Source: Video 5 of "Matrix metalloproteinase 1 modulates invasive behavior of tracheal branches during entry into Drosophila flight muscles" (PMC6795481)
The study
The authors film how tracheal (air-tube) branches grow into the indirect flight muscles during pupal development, and test what matrix metalloproteinase 1 (MMP1), an enzyme that can cleave extracellular matrix, does in the tracheal cells.

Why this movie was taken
It is a close-up of individual tracheal branches at the dorso-ventral flight muscles of living pupae, 53 h after puparium formation. Two panels side by side: left, control; right, tracheal-specific Mmp1 knock-down (label btl>Mmp1 RNAi(2): RNAi driven in tracheal cells by btl-Gal4). Greyscale signal is palmitoylated mKate2, which labels tracheal cell membranes; the muscle is not shown. Arrows were added by the authors to point at parts of the branches. Confocal z-stacks of about 100 µm, one every 10 min; the printed clock runs from 00:00 to 09:00 h. Scale bars 10 µm. Many file frames are repeats (about 55 distinct).

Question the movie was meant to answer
How do individual tracheal branches and their tips look and behave over time in the control and in the Mmp1 knock-down, and do the two differ?

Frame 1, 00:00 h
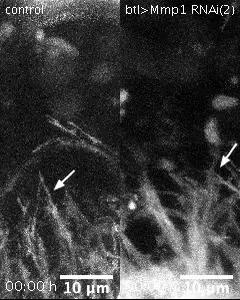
Tracheal cells are growing toward and along the dorso-ventral flight muscles, building the air supply these muscles will need for flight. In Drosophila, tracheal cells respond to the FGF ligand Branchless through the receptor Breathless; their tips extend thin protrusions and the cell behind elongates and branches, later forming a gas-filled tube. In flight muscle, branches eventually enter the fibres, so they must pass extracellular matrix. MMP1 could cleave that matrix, or release or process signals held in it. Because btl-Gal4 drives the RNAi in tracheal cells, the experiment asks whether the branches need their own MMP1.

At 53 h after puparium formation, both genotypes already have branches. Palmitoylated mKate2 outlines slender control branches running roughly side by side, the arrowed one tapering to a fine point. Ahead of them, oblique tracheal processes send a strand arching over all the branch ends. The wider companion movie shows the same two fields with Myofilin-GFP: the arch there traces the muscle's rounded margin, with the arrowed tip roughly 8 µm short of it. In the knock-down, thick stalks fan out from a bright base and carry finer side processes, ending roughly 11 µm short of the margin. Losing MMP1 has not prevented outgrowth or branching by this stage, though knock-down may be incomplete, and tracheal depth or branch order could explain the stouter look. Rounded bodies beyond the branches are unidentified, possibly other cells.

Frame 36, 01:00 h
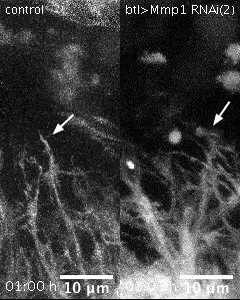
Tracheal branches in both genotypes extend over this hour, but the control is also being carried. The arrowed control tip gains little ground for about 20 minutes, then ends roughly 8 µm ahead. The stalks behind and the nearby oblique processes shift about 2 to 4 µm the same way, as does the muscle margin in the wider companion movie, so the tip itself probably gains 4 to 6 µm. Flight muscle fibres are known to keep growing after 48 h (PMC7815313), and such growth probably moves the tracheae on them. The arching strand loses its far part by 00:20 and is gone by 00:40, so that reach was temporary. Behind the tip the branch remains one slender stalk. A neighbouring branch reached ahead at 20 minutes but now ends behind the arrowed one in a hooked tip, suggesting that tips probe and retract as well as advance.

The arrowed knock-down branch covers a similar distance although its stalk base does not move forward, so tracheal MMP1 knock-down does not stop it from extending. It carries many fine processes, some crossing gaps between stalks, while the thick neighbouring stalk hardly lengthens. One possibility is that reduced matrix cleavage leaves tips less able to commit to one path, but density or focal depth could also explain the bushier look. The rounded bodies change position between time points, so they may be motile cells such as haemocytes.

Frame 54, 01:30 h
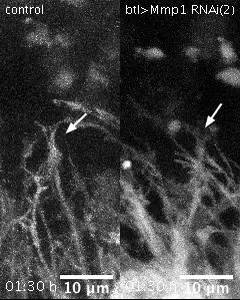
Tracheal tips in both genotypes spend this half hour probing more than gaining ground. The arrowed control tip draws back about 3 µm within 10 minutes and thickens into a spearhead, then regains the distance. By 01:30 its swollen head has forked: one thin process reaches toward the neighbouring branch, and another arches toward the oblique processes. Whether these touch or merely overlap in depth is unclear. The neighbour also sprouts short spikes. Such fast extension and loss fits actin-based filopodia, which in other tracheal cells help sense FGF; the swelling probably holds membrane and cytoplasm gathered as the tip shortened.

The arrowed knock-down branch makes little net advance, yet its fine processes turn over quickly: a long curved lateral one is lost from view, a similar one appears at 01:20, and several short spikes occupy that side by 01:30. Protrusive activity therefore persists with reduced tracheal MMP1. Because the control tip now probes several directions too, forking alone does not support my earlier idea that knock-down tips commit less well.

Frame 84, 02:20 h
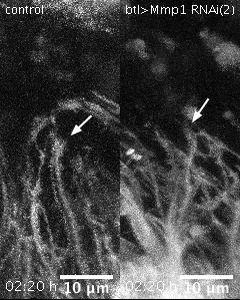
Tracheal tips in both genotypes keep cycling between collapse and re-extension, so lively protrusion brings little net gain. In the control, the forked head does not mature into two branches: by 01:50 it has shrunk back about 4 µm to a blunt tip with short spikes, which swells and by 02:20 sends a thin process forward again. Its neighbour shortens to a rounded end at 02:00, then regrows several micrometres in 20 minutes to lie beside it. Meanwhile a strand arches again from the oblique processes over both branch ends, dim from 01:50 and thick by 02:20, much as one did at 00:00. In the companion movie it follows the muscle's rounded margin, which probably offers a repeatable path. Contact with the tips cannot be told from overlap in depth. The stalks behind move little, so probably only the actin-rich ends are unstable.

The arrowed knock-down branch throws out long, slanting processes that change every 10 minutes, but by 02:20 one forward process has become a thicker, straighter shaft while fine side processes persist. Probably membrane and cytoplasm have filled one protrusion, though focal depth may contribute. If so, reduced tracheal MMP1 still permits a tip to consolidate a path, further weakening my commitment idea.

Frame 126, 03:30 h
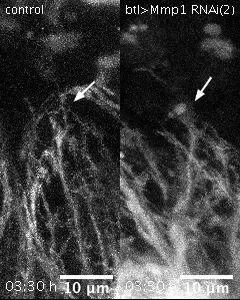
The control tip runs through one full cycle of advance and collapse, and its stalk gains less than its reach suggests. Between 02:20 and 02:40 the blunt head narrows into a thin shaft that reaches the oblique processes, about 7 µm ahead, and puts out a side process. By 03:00 it has shortened into a swollen, forked head, then again sends fine processes to that boundary, now spanned by an arching strand that continues past the branch ends. In the companion movie this boundary lies at the muscle's margin, so the tip may be turning back where its substrate ends. Membrane held in the head probably feeds each new extension. The head itself ends only about 2 µm ahead, similar to the shift of the oblique processes and margin, so it has probably been carried. The neighbour loses its forward reach and ends hooked beside the arrowed branch.

The knock-down shaft persists, supporting a consolidated path, although its spikes multiply and thin out again. Its arrowed end moves roughly 4 µm forward, beside a rounded body that stays close by, and transient fine processes reach farther ahead. The stalk base moves less than 1 µm, so most of this is growth: reduced tracheal MMP1 still allows long-range probing and some advance.

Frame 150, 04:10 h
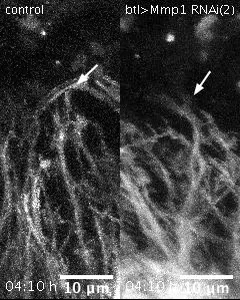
Tips in both genotypes again send out thin explorers, and in each a short-lived probe is followed by a broader structure. The arrowed control shaft thickens at 03:40, then a fine process reaches the oblique bundle and briefly pokes past it at 03:50, while the swollen head stays about 7 µm behind. A process arching from the bundle across the branch ends then brightens and thickens by 04:10, and the arrowed branch's thin end meets or overlaps it. Which cell made the arch is unclear. The neighbour shortens about 2 µm to a bright, rounded end, probably membrane gathered by retraction.

The knock-down tip throws out a filopodium roughly 14 µm long by 03:50, which fades by 04:10. The end of the shaft meanwhile broadens and bends in the same direction, so one probe may have guided growth. Reduced tracheal MMP1 therefore limits neither reach nor consolidation here. The rounded body beside this tip is gone by 03:40, so it was not a lasting partner.

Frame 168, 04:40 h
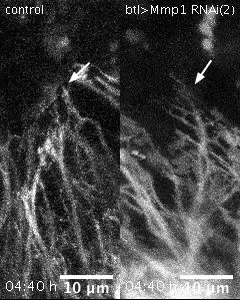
Broad structures that formed half an hour ago thin out or come apart in both genotypes, so a thickened process is not yet a committed branch. In the control, the arch across the branch ends fades by 04:30 to a dim, diffuse band by 04:40, while the oblique bundle ends in a bright, blunt tip. The bundle may have pulled part of the arch's membrane back, but the remaining band means a thin strand could still lie there. The arrowed end stays within about 1 µm of its earlier position, now with a gap to the bundle, so any contact did not last. From 04:30 it runs more clearly into a slender curved branch beside it than into the central shaft's swollen head, so which branch owns this end is uncertain. The neighbour's rounded end regrows roughly 4 µm and meets or overlaps the arrowed shaft.

In the knock-down, the bent, broad end splays by 04:20 into fine processes, then into comb-like rows on both sides of the persisting shaft by 04:40. The rows slant at 32 to 43 degrees across a steep shaft, fairly close to the muscle's striations at about 25 degrees in the companion movie, so they may follow its fibre direction. My suggestion that a probe had guided growth is weakened. Tips lacking some MMP1 still protrude vigorously; they look spikier here than the control, but one branch cannot establish a genotype effect.

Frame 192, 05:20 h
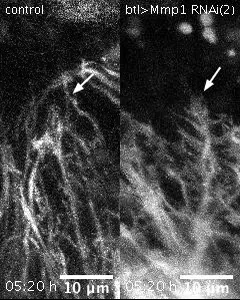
The control's arch re-forms along the same route. It brightens from the bundle's swollen end by 05:00, and by 05:10 it is a continuous strand roughly 18 µm long, whose far part dims by 05:20. Regrowth from that blunt end fits the bundle as its source, though refilling of a thin surviving strand or a depth shift could look alike. The companion movie puts this route along the muscle's rounded margin, so the muscle surface or its matrix probably guides it. The arrowed end sends a thin process past the arch's path at 04:50, loses it by 05:10, and ends at or over the arch. Its link to the central shaft, visible at 05:00, fades by 05:20, leaving it continuous with the slender curved branch and favouring that owner. The neighbour's bright end stays against the central shaft, a longer-lasting apparent contact.

The knock-down tip drops its long forward processes by 05:00, narrows, then broadens into a straighter, brush-like end by 05:20. Fine side processes persist. The stalk base shifts about 1 µm sideways but not backward, so the loss of 1 to 3 µm at the end is real shortening: reduced tracheal MMP1 leaves protrusion active, without net advance here.

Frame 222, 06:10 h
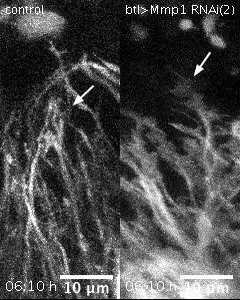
The control's arrowed region now looks like two structures with different fates. The slender curved branch meets the arch and, at or beneath it, continues into a new process: a thin probe lies beyond the arch at 05:30, where one had briefly stood at 04:50, loops at 05:40, is gone at 05:50, then reappears hooked and by 06:10 is forked, about 6 µm past it. Their alignment suggests one branch crossing, though overlap is possible. The thin link to the central shaft returns at 05:30 and fades again by 06:10, so it was probably a separate filopodium and last note's continuity was partly overlap. The arch has persisted since 05:00. The neighbour's swollen end slims into forward prongs, as if spending stored membrane.

The knock-down tip sends faint long filopodia forward at 05:50, then spreads into a dim fan bent the same way, gaining about 2 µm beyond the stalk's own shift. One side process thickens and lasts 30 minutes. Low tracheal MMP1 still permits slow advance here.

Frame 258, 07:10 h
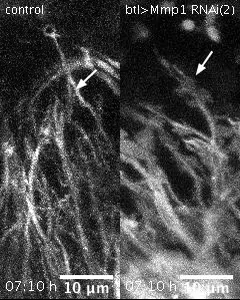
Tips in both genotypes now hold on to forward growth they had repeatedly lost. In the control, the process beyond the arch persists for the whole hour instead of collapsing. Its shaft straightens into line with the slender curved branch, which strengthens the one-branch reading, and its reach grows by about 2 µm. From 06:30 its end is a small ring, later with a side spike, perhaps a filopodium curled back or wrapped around unlabelled material. The large rounded body ahead is gone by 06:30, yet the process stays, so it needs no lasting contact with that body.

The knock-down fan splays into long filopodia by 06:50. One direction is then kept as a thicker process, reaching roughly 6 µm farther by 07:10 while the stalk moves only about 1 µm. The side process seen earlier also persists and now appears about twice as long, possibly by overlap, with new curved processes beside it. Filling of selected protrusions with membrane and cytoplasm probably underlies this; reduced tracheal MMP1 does not prevent it here.

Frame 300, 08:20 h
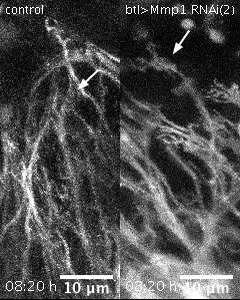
Control and knock-down both keep their forward gains but use them differently, though each is a single branch. In the control, the process beyond the arch stays out throughout. It thickens, and its looped end widens and lengthens, but its tip gains only about 1 to 2 µm, no more than the arch and the stalks behind shift. It is probably filling an established path with membrane rather than exploring.

The knock-down's forward process loses only its thin outer 2 to 3 µm by 07:20, leaving a thicker, blunter end. The rest fills out into shaft, so the process did become lasting growth, and the old fan stays behind as a bulge on its side. From 07:30 the new end broadens, and from 07:40 it forks, one arm reaching toward a faint rounded body and the other bending sideways. Both arms are still there at 08:20, and the thick part of the branch now ends about 6 µm farther on. Trimming a probe and thickening its base thus go together. A second tip enters from the side by 07:30, soon carrying a tuft of fine processes, and curled processes gather near the stalk. Bushy protrusion with low tracheal MMP1 is therefore not confined to the arrowed branch, though its link to genotype remains tentative.

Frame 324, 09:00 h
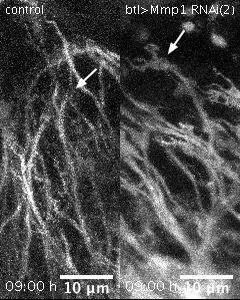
Both branches hold their paths and remodel mainly their ends. In the control, the process beyond the arch stays out, but its broad looped end shrinks to a small ring by 08:30 and to a thin sideways hook by 09:00, without gaining ground. The filling I inferred at that end was therefore temporary, although the shaft nearer the arch remains stout. A fine strand between the oblique bundle and the slender curved branch becomes clearer from 08:30 and persists, perhaps a bridging process, though overlap in depth remains possible.

The knock-down shaft also pauses: its fork stays in place and both arms survive, curling into small loops by 09:00. The second tip sends a process roughly 5 µm long out of its tuft from 08:50. With reduced tracheal MMP1, tips thus still protrude, fork and sustain shafts after nine hours. The knock-down ends look broader and bushier than the control's slender one, but these few branches cannot establish a genotype effect or slower invasion.

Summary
Tracheal branches supply flight muscles with air by extending unstable tips from more stable stalks. From 00:00 to 09:00, both genotypes continually replace fine, probably actin-based processes, while stalks change more slowly. Control tips repeatedly reach forward, collapse into swollen heads and re-extend, notably from 01:00 to 03:30. A strand seemingly made by the oblique bundle arches over their ends at 00:00, is gone by 00:40, returns from 01:50, fades by 04:40 and is bright again from 05:00 to 09:00. A process beyond the arch, apparently continuing the slender curved branch, appears at 05:30, is lost at 05:50, returns by 06:10 and then persists with a remodelling end.

With tracheal Mmp1 knock-down, one shaft consolidates by 02:20, carries comb-like side processes at 04:40 and fans out by 06:10. A forward process then trims its tip, thickens into shaft and forks by 07:40, both arms persisting. Its end travels about 20 µm while its base moves about 1 µm, so this is growth. In the control, the bundle, branch ends and stalks shift 11 to 18 µm together, much as the muscle margin does in the wider companion movie of these two fields. Muscle growth, known at this age (PMC7815313), probably carries them. Known Breathless signalling probably drives outgrowth, but no signal or matrix is visible here.

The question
This movie answers the question partly. Tips in both genotypes probe, retract, branch and keep some extensions. Control ends are mostly slender and taper to one or a few fine processes (00:00, 06:10, 09:00), although heads swell transiently (02:20). The measured knock-down shaft is moderately thicker, about 1.3 to 1.5 µm against 0.7 to 1.2 µm for the measured central shaft and forward process of the control, and knock-down ends are broader and bushier (04:40, 06:10, 09:00). Reduced tracheal MMP1 does not abolish motility or growth here, and my early idea of weaker path commitment gained no support. Comparing advance is unsafe: knock-down tips begin about 11 µm short of the muscle margin and reach it only near the end, whereas control tips are near it by 02:40 and then travel with it. One field per genotype, differing depth, uncertain branch identity and unknown knock-down strength prevent a firm comparison. In a companion view of the dorsal longitudinal muscles, knock-down tracheae leave more muscle bare, so a deficit may lie in coverage or entry, which this view cannot judge.

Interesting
First, the control arch re-forms on one route (00:00, 01:50, 05:00). That route follows the muscle's rounded margin in the companion movie, so muscle surface or matrix may guide it. Confidence is good for the route, low for the cause. Imaging laminin or collagen IV with trachea would test this, as would locally cutting the surface by laser.

Second, knock-down side processes form nearly parallel rows at 04:40, within about 10 to 20 degrees of the muscle's striations in the companion movie. They may follow fibre grooves, or reflect poor filopodial pruning. The pattern is clear, its link to MMP1 tentative. Filopodial lifetimes in many matched branches, a second RNAi line and rescue with active or catalytically dead MMP1 would separate these.

Third, rounded bodies beyond the tips change position and sometimes lie near them. They may be haemocytes, which can deposit matrix (PMC5695906), but some also appear in the Myofilin channel, so autofluorescent cells or debris are likely among them. Confidence is low. A haemocyte marker would identify them; if they are haemocytes, ablation would test whether tips need them.

